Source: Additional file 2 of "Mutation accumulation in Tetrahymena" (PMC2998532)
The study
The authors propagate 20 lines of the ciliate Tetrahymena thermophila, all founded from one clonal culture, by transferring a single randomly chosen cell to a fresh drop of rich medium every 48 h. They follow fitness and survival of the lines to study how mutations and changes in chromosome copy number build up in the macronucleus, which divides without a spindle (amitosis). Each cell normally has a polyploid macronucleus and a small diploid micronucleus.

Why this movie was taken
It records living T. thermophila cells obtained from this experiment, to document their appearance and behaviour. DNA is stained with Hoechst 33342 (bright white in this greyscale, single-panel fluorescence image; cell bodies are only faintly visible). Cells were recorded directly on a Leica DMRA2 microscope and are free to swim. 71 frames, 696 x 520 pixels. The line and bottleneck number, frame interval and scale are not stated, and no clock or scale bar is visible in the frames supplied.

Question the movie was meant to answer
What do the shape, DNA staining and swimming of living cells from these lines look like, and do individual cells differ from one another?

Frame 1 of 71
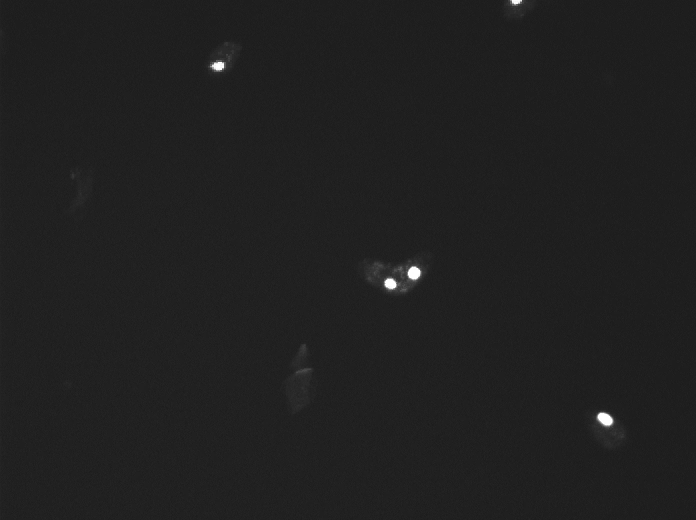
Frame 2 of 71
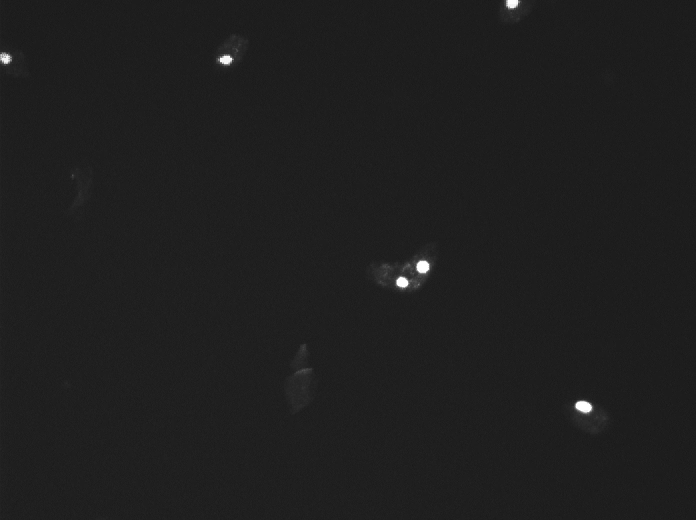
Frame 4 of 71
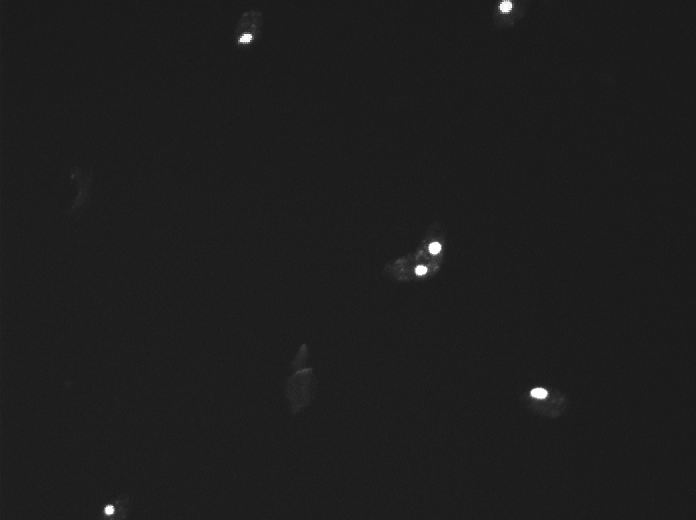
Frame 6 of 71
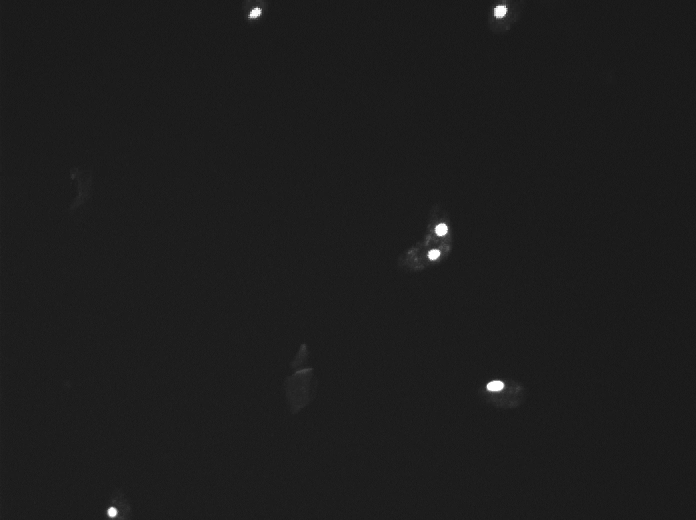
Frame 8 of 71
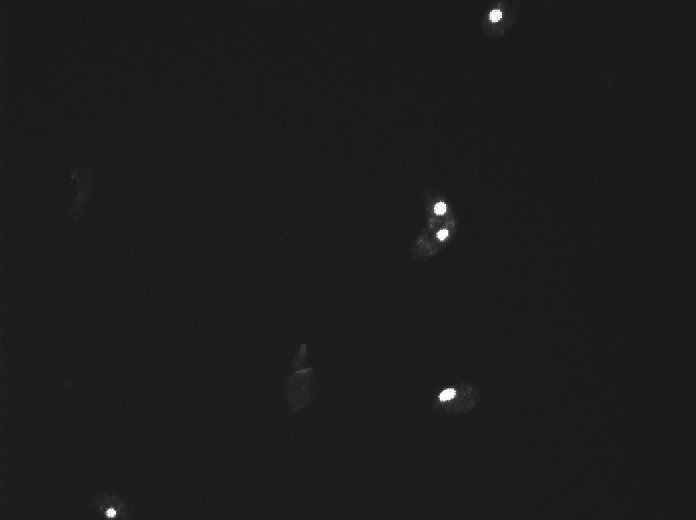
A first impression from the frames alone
The bent cell's turning rate stays constant while its speed falls and its circle tightens. Seen: the line joining the two macronuclei rotates about 360° in frames 1-36 and again in 36-71, roughly 10° per frame each time. By my rough contact-sheet estimates, the second circle is about 15% narrower and the path about 10% shorter. Established: at low Reynolds number, a rigid body with a fixed pattern of ciliary thrust should slow and turn more slowly together, so curvature stays constant. Inference: fixed shape alone, the notes' explanation, is incomplete. The cilia may be redistributing thrust, or the cell's distance from the glass may be changing. The steady rotation also suggests even frame spacing.

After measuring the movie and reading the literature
A bent Tetrahymena changes speed but turns steadily
In the one movie available, one crescent-shaped, two-nucleus Tetrahymena swam two circles of different size because its forward speed rose and fell by about half while its turning rate stayed nearly the same; why is not known.

The cause of this behaviour cannot be tested in this movie: neither height above the glass nor the ciliary beat was recorded. What can be tested is the motion, in one crescent-shaped Tetrahymena over two loops.

The first reader's estimate holds. Tracking both macronuclei in all 71 frames gives a turning rate of 10.27 degrees per frame in the first loop and 10.25 in the second, while mean speed falls 12% and fitted radius 16%. The exact equality is partly luck, because turning dips as the cell overlaps debris at frames 65-67. Before that, turning differs by 2% and speed by 15%.

Speed does not simply decline. In both loops it rises and falls once, from 10.2 to 15.5 and from 9.4 to 13.3 px/frame. Turning does not follow: the pooled log-log slope is -0.03 (95% interval -0.27 to 0.26), against 0.94 for a synthetic cell whose turning scales with speed. Single loops are weaker evidence, with slopes of 0.14 and -0.20 from few blocks, and turning still varies by about 8%.

A constant sideways push large enough to cause the speed swing would swing the direction of travel by more than 10 degrees either way. The heading-linked swing is 1-2 degrees, although travel direction does shift by about 6 degrees overall and correlates with speed. The cell is therefore mostly slowed along its own axis.

I favour varying closeness to the glass, at only about 45%. Established hydrodynamics says walls resist sliding more than turning about the wall's normal, and normal T. thermophila slow in narrowing gaps (PMC5832702). Position in the first loop predicts most of the second loop's slowing, but the reverse prediction fails, and a time trend remains. Nuclear image size falls as speed rises, but cannot be separated from position in the field. Changing ciliary thrust remains a serious rival, and small shape changes are not excluded.

So the first reader's rule that speed and turning must fall together applies away from walls; its failure here does not by itself show altered ciliary thrust.

The source paper reports only 'altered circular swimming behavior', with three stills in Figure 5B; its other figures and supplements contain no motion data. What is left as new is a small measurement: in one bent cell, speed varied while turning hardly did. Focus-stepped or side-view recordings of several bent cells, with ciliary beat, would decide the cause.

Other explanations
1. Ciliary thrust changing with time or heading (first reader's idea), about 30%. FOR: a time term is needed beyond heading (BIC 56.0 to 32.1). AGAINST: thrust would have to change about 1.5-fold with little change in turning; cilia are not visible, so untested.
2. Constant lab-frame force, such as gravity on a tilted slide, about 10%. FOR: speed peaks at headings 213° and 245°, near the net drift direction. AGAINST: sideways drift of the needed size would swing the travel direction by ±12.9° and ±10.5° in the two loops; the heading-linked swing is 0.9° and 1.7°. Counter-evidence to a strictly fixed direction: it ranges from -8.5° to -2.7° to the body axis over 5-frame blocks and correlates with speed (r 0.60), so a small lateral component remains.
3. Bulk flow, about 3%: same direction test. The other cells swim actively and are a weak control.
4. Shape change, about 10%. Nuclear separation varies only 25.78-26.34 px in blocks, but correlates with speed in loop 2 (r 0.72), not loop 1 (r 0.09). Tip-to-tip bend was too noisy to exclude a small change.
5. Frame timing, camera drift or tracking error, about 2%.
6. Debris: explains the dip in turning at frames 65-67 only; the slower loop is present before it.

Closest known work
Nearest: PMC5832702 (opened in passages). T. thermophila between converging glass plates. SAME: speed falls in a narrow gap through lubrication and reduced beating. DIFFERENT: normal-shaped cells, no steady circling. What is left as new: one bent cell whose speed varies about 1.5-fold while turning rate hardly changes.
PMC8479359 (opened in passages): L-shaped particles circle because of shape; one propulsion force scales both translation and rotation in its equations, unlike this cell.
PMC6284593 (opened in passages): Paramecium slides on glass at about a tenth of bulk speed; turning not reported in passages read.
PMC3794946 (opened in passages): Tetrahymena slowed at the water-air surface; normal cells.
PMC8531007 (opened in passages): normal T. thermophila swim right-handed helices.
PMC8622496 (opened in passages): T. pyriformis accumulation at interfaces; no circling kinematics in passages read.
PMC4438609, PMC10133482, PMC9586295: search hits only, not opened.

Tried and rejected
Constant drift plus rigid circle: fails in amplitude and travel direction. Time alone: R2 0.05. Frame jitter, camera drift: checks. Cross-loop prediction: neither heading nor position transfers well both ways. Nuclear size as a depth cue: not separable from position in the field. Bend angle from tips: too noisy, corrupted by debris at frames 64-68. Literature searches for circling or boomerang-shaped Tetrahymena and steady turning at varying speed: no match. No scale, so no absolute speed.

